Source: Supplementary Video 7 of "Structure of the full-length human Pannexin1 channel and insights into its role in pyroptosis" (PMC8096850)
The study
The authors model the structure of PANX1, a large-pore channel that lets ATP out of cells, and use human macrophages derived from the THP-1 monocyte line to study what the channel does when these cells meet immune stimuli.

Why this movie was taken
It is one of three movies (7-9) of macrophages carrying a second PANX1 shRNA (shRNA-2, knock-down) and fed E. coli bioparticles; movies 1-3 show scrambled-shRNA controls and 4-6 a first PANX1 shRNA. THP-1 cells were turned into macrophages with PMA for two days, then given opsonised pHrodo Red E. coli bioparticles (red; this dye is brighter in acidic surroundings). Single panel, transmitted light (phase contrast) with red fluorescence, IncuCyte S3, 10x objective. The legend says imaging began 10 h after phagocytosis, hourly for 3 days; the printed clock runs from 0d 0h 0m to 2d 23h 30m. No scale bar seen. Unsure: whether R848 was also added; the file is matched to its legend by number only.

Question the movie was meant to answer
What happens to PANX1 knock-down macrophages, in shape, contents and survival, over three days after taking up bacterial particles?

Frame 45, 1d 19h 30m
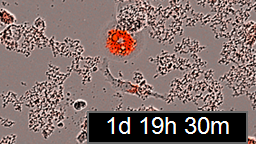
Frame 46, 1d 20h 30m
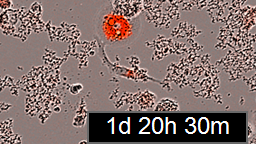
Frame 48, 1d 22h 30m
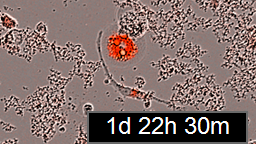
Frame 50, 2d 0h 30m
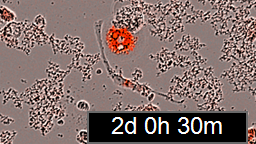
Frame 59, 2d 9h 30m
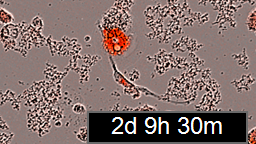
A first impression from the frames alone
Grainy cargo becomes smooth, round, enlarging pHrodo-filled compartments while the label is kept. Seen: until about 1d 9h the cargo is a mass of fine grains. From about 1d 11h 30m discrete round compartments stand out. By 2d 12h to 2d 23h the cell is packed with smooth, evenly filled spheres of many sizes, and the total loaded area falls little. Established: pHrodo is bright in acid, and lysosomes enlarge when fusion outpaces fission or when they swell osmotically. Inference: the particles may have been broken down to soluble or gel-like material that stays trapped in acidic lumens, a storage-like block after digestion. That differs from a failure to acidify. The notes report the growth. The change from grains to even filling is a further clue that digestion proceeds but clearance or membrane recycling does not.

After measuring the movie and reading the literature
Bacteria-fed macrophages slowly fill with swollen red vacuoles
Four filmed macrophages with reduced PANX1 that ate labelled bacterial particles lived for days while their grainy red cargo gave way to round, growing red vacuoles, a change the paper's own movie legends already report.

What cannot be tested comes first. These 10x movies have no membrane or content marker, no control cell that stays bright and alive past day one, and no rescue. Cause and mechanism are therefore open.

A macrophage that has eaten particles must digest them and then break its large digestive compartments back into small lysosomes. The reader saw cargo turn from grains to growing round compartments that stay red, and proposed digestion without clearance.

The change is real in 4 loaded cells from 3 of 3 knock-down movies viewed, across two shRNAs. In movie 7 a roundness detector finds almost nothing before frame 45, about one disc per frame in frames 45-60 and four in frames 69-73, while the largest grows from about 4.2 to 5.6 pixels. A late vacuole pasted into early grainy cells was found 128 of 128 times, so early absence is not blindness. Red in that cell more than doubles, then holds.

Two results cut against a general rule. A small loaded cell in movie 8 survives to frame 73 and stays grainy. The detector also missed packed vacuoles in late movie 8, which rest on the eye.

None of three control movies shows the change, but their main cells collapse by about frames 9-18, and no red object stays bright past frame 24. Vacuoles mostly appear later, although movie 4's ring begins near frame 18. So 'PANX1 loss makes vacuoles' cannot be told from 'PANX1 loss lets cells live long enough to make them'.

The interpretation is partly supported. Kept red argues against a general failure to acidify. Smooth, trapped, digested content is not shown: phase texture modulates the red overlay and about half the pixels are clipped. Enlargement of phagolysosomes by fusion or swelling is the best broad account; swelling when material accumulates is established, and PIKfyve loss gives macrophages giant vacuoles.

The source already reports the main point. Its legends say knock-down cells become 'filled with growing vacuoles'; Fig. S10 plots kept fluorescence and growing cells, with a matching cartoon. Fig. S9 confirms the knock-down. The text passages read take up only cell death. What remains is the order of textures and an untested idea. The decisive experiment is to keep control cells alive by another route and see whether they vacuolate.

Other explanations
1. Survivorship: loaded macrophages that live long enough often vacuolate, and PANX1 loss only lets them live. FOR: controls collapse by about frames 9-18 and 0 red objects stay bright past frame 24; discs become clear at about frames 30-46 in movies 7 and 8. AGAINST: movie 4's ring starts near frame 18, overlapping control death; one loaded survivor in movie 8 stays grainy, so survival alone is not sufficient; no surviving control exists to test it. About 60% as the reason for the control contrast; compatible with the best explanation.
2. Optical unmasking by flattening, focus or debris loss. FOR: movie 7's cell flattens late. AGAINST: discs precede frame 62; the rounded movie 8 cell shows them; growth continues in movie 4's already flat cell. About 10% as sole cause.
3. Clipping hides early vacuoles. AGAINST: spike-ins found 128/128 and early clipping is not consistently higher. About 3%.
4. Continued feeding or uptake of loaded remains adds new large compartments. FOR: red sum more than doubles in movie 7; a red cell touches it at frames 35-36. AGAINST: discs grow after the red plateau. About 25% as a contributor.
5. Lipid droplets or non-acidic vacuoles over red cargo. FOR: pale discs, clipped red. AGAINST: discs keep a red tint. About 15%, since the overlay cannot separate them cleanly.
6. Fission failure of the PIKfyve/TRPML1 kind. Similar look is known; untested here. About 15%.

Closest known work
Nearest: PMC8096850 (the source, opened): same growing vacuoles, same kept fluorescence, in its legends and Fig. S10. Left as new: only the visible order (grains first, discs later) and an untested reading of it as trapped digested cargo.
PMC9559593 (opened in passages; review): lysosomes swell when catabolite export fails or material accumulates; same principle, not PANX1 or E. coli particles.
PMC11171791 (opened in passages): PIKfyve-deficient zebrafish macrophages enlarge with giant vacuoles like lysosomal storage; similar look, other cause.
PMC8610251 (opened in passages): lysosome coalescence under PIKfyve inhibition; no long-term cargo.
PMC12377716 (opened in passages): syntaxin-2 knock-down macrophages keep undigested E. coli through poor acidification; differs, pHrodo stays bright here.
PMC8863609 (opened in passages): pannexin-1 contributes to P2X7-triggered lysosome leakage; no vacuole growth in the passages read.
PMC5012892 (abstract only, not opened): IncuCyte pHrodo assay.

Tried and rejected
Blob detector on mean RGB: noisy, and it lost the movie 7 cell after frame 61; replaced by a roundness detector. That tracker lost movie 8; redone, but it finds 0 discs in late movie 8 where the eye sees packed vacuoles, so those frames are visual only. Separating red from phase by R-B rejected as a test of even filling. Debris loss at frame 62 as cause rejected by timing. Surviving bright control cells were looked for and not found past frame 24. Pale red-free areas in the movie 1 control cell at frames 8-10 were considered as early vacuoles; they are not red-filled, rimmed discs and may be nucleus or cleared cytoplasm, so they were not counted. Title/abstract searches surfaced no other paper on this combination.

